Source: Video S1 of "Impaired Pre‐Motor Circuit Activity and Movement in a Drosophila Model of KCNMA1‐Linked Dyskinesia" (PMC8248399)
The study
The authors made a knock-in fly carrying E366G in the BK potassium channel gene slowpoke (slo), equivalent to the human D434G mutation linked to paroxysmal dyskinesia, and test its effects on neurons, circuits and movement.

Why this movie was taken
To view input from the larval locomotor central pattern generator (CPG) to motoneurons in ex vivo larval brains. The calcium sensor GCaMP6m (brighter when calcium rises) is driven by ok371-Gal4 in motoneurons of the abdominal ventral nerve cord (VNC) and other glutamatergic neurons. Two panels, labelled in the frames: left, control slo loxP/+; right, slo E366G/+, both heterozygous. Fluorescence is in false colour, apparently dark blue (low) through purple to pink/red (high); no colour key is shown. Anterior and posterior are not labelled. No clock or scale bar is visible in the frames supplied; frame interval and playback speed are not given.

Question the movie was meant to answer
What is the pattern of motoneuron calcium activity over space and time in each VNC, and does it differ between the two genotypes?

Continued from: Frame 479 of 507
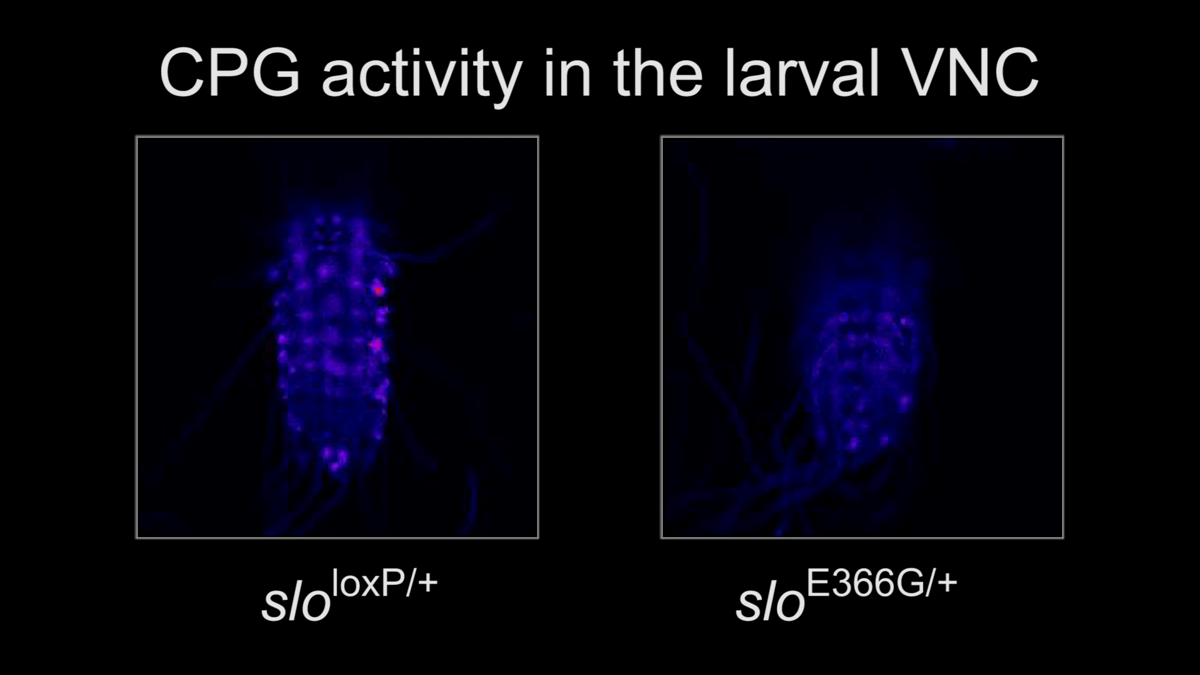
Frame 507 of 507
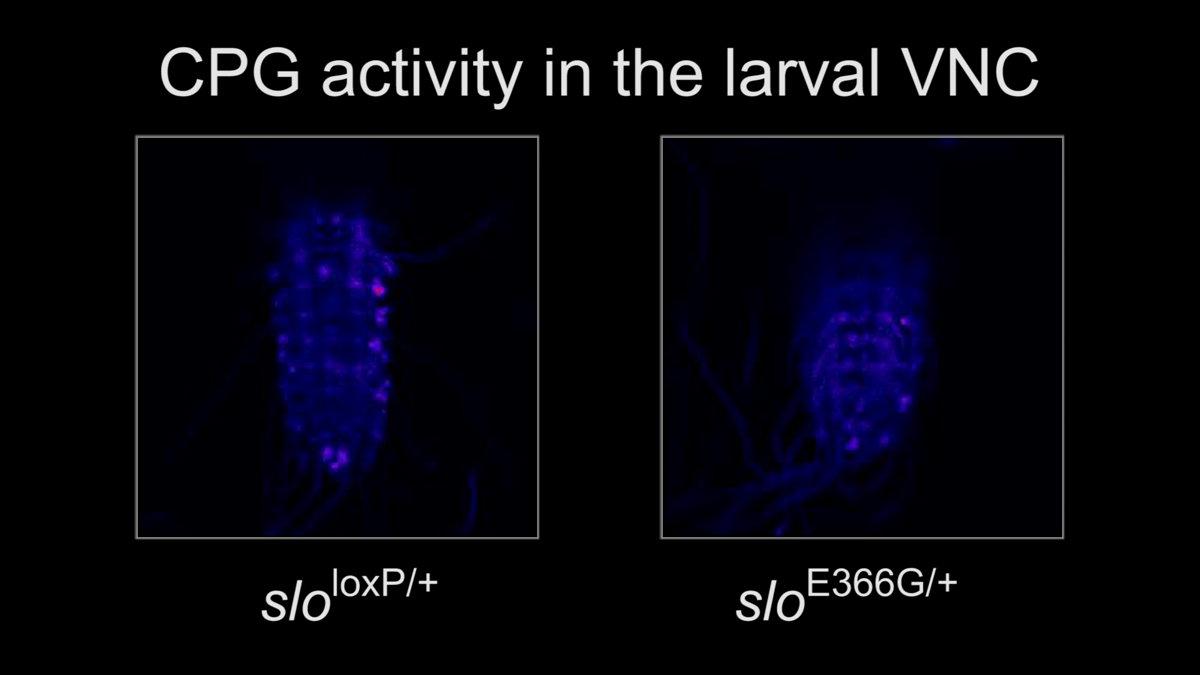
The control cord comes to rest after its last wave as premotor drive ends. Motoneuron calcium falls across the mid-abdominal neuropil and then more slowly, while the nerves dim and the brightest anterior cell bodies persist. Anterior neuropil on one side keeps more calcium than the other, as in an earlier pause, so weak one-sided drive may linger; no new posterior burst follows.

E366G/+ motoneurons build another weak event: mid-cord neuropil on both sides rises together and the nerves brighten, peaking near frame 491, then both ease slightly while an anterior haze remains. It stays modest, and segments peak within about two frames of each other, so no front forms.

Over the movie, control motoneurons carry seven forward waves and one failed attempt, against two forward waves and three weak, unpropagated rises in E366G/+. When E366G/+ does carry a wave, its order and delay between segments resemble control. This fits CPG output that starts waves less often and less strongly, with propagation largely intact. Altered BK function could cause it in CPG neurons, motoneurons or both, but one cord per genotype, in differing focus, cannot settle that.

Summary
Premotor CPG interneurons excite and inhibit larval motoneurons segment by segment, and GCaMP6m reports the resulting calcium. No frame interval is given, so times are in frames. Control motoneurons carried seven posterior-to-anterior waves, consistent with fictive forward crawling. One was in progress at frame 1; others began near frames 86, 135, 258, 327 (a renewed burst), 396 and 431. Each observed onset was abrupt and bilateral, and each wave ended anteriorly. The third wave stalled while posterior calcium fell by half and recovered; a burst near 293 dropped as far and failed, then rekindled. Pauses varied, suggesting a threshold more than a fixed clock.

E366G/+ motoneurons carried two waves in the same direction: one in progress at frame 1 that ended near 38, and one that built from about 140 and ran forward at 164–178. Weak rises peaking near 329, 366 and 491 involved many segments together and did not propagate.

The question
The movie answers partly. Control shows repeated, bilateral forward waves, with nerves following in order (frames 1–36, 86–118, 258–286, 396–425). E366G/+ can produce the same pattern (20–38, 164–178), with about two to three frames between segments in both cords, but did so twice against seven times and with a smaller relative rise. The clearest difference is therefore how often waves start, not their direction or sequence. The movie cannot establish a genotype effect, because there is one cord per genotype and focus, mounting and possibly health differ; in other control cords the mix and frequency of patterns vary widely (PMC12088524). Nor can it place the BK effect in CPG neurons or motoneurons.

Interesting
One-sided anterior activity in control appeared around frames 125–137 and 315–330, resembling a fictive head sweep, and the second accompanied wave failure. Head-sweep and forward-wave circuits may compete. Sure of the asymmetry, unsure of the competition; image many cords while silencing candidate commissural interneurons.

Anterior control motoneurons lost residual calcium quickly as posterior bursts began (86, 258, 396), but levelled off when none followed. This suggests inhibition ahead of the front. Moderately sure; record anterior motoneurons in voltage clamp for inhibitory currents at burst onset, or block GABA and glutamate-gated chloride channels.

The second E366G/+ wave took over twenty frames to build, and three weaker rises never spread, whereas control bursts neared their peak within about a dozen. Altered BK current might keep CPG excitation below the level that launches a wave while sparing propagation. Low confidence: health could explain it, and D434G raises firing in mouse neurons (PMC9275823), so the effect could be indirect. Express E366G only in premotor neurons or only in motoneurons, try BK blockers, and count waves in many cords.

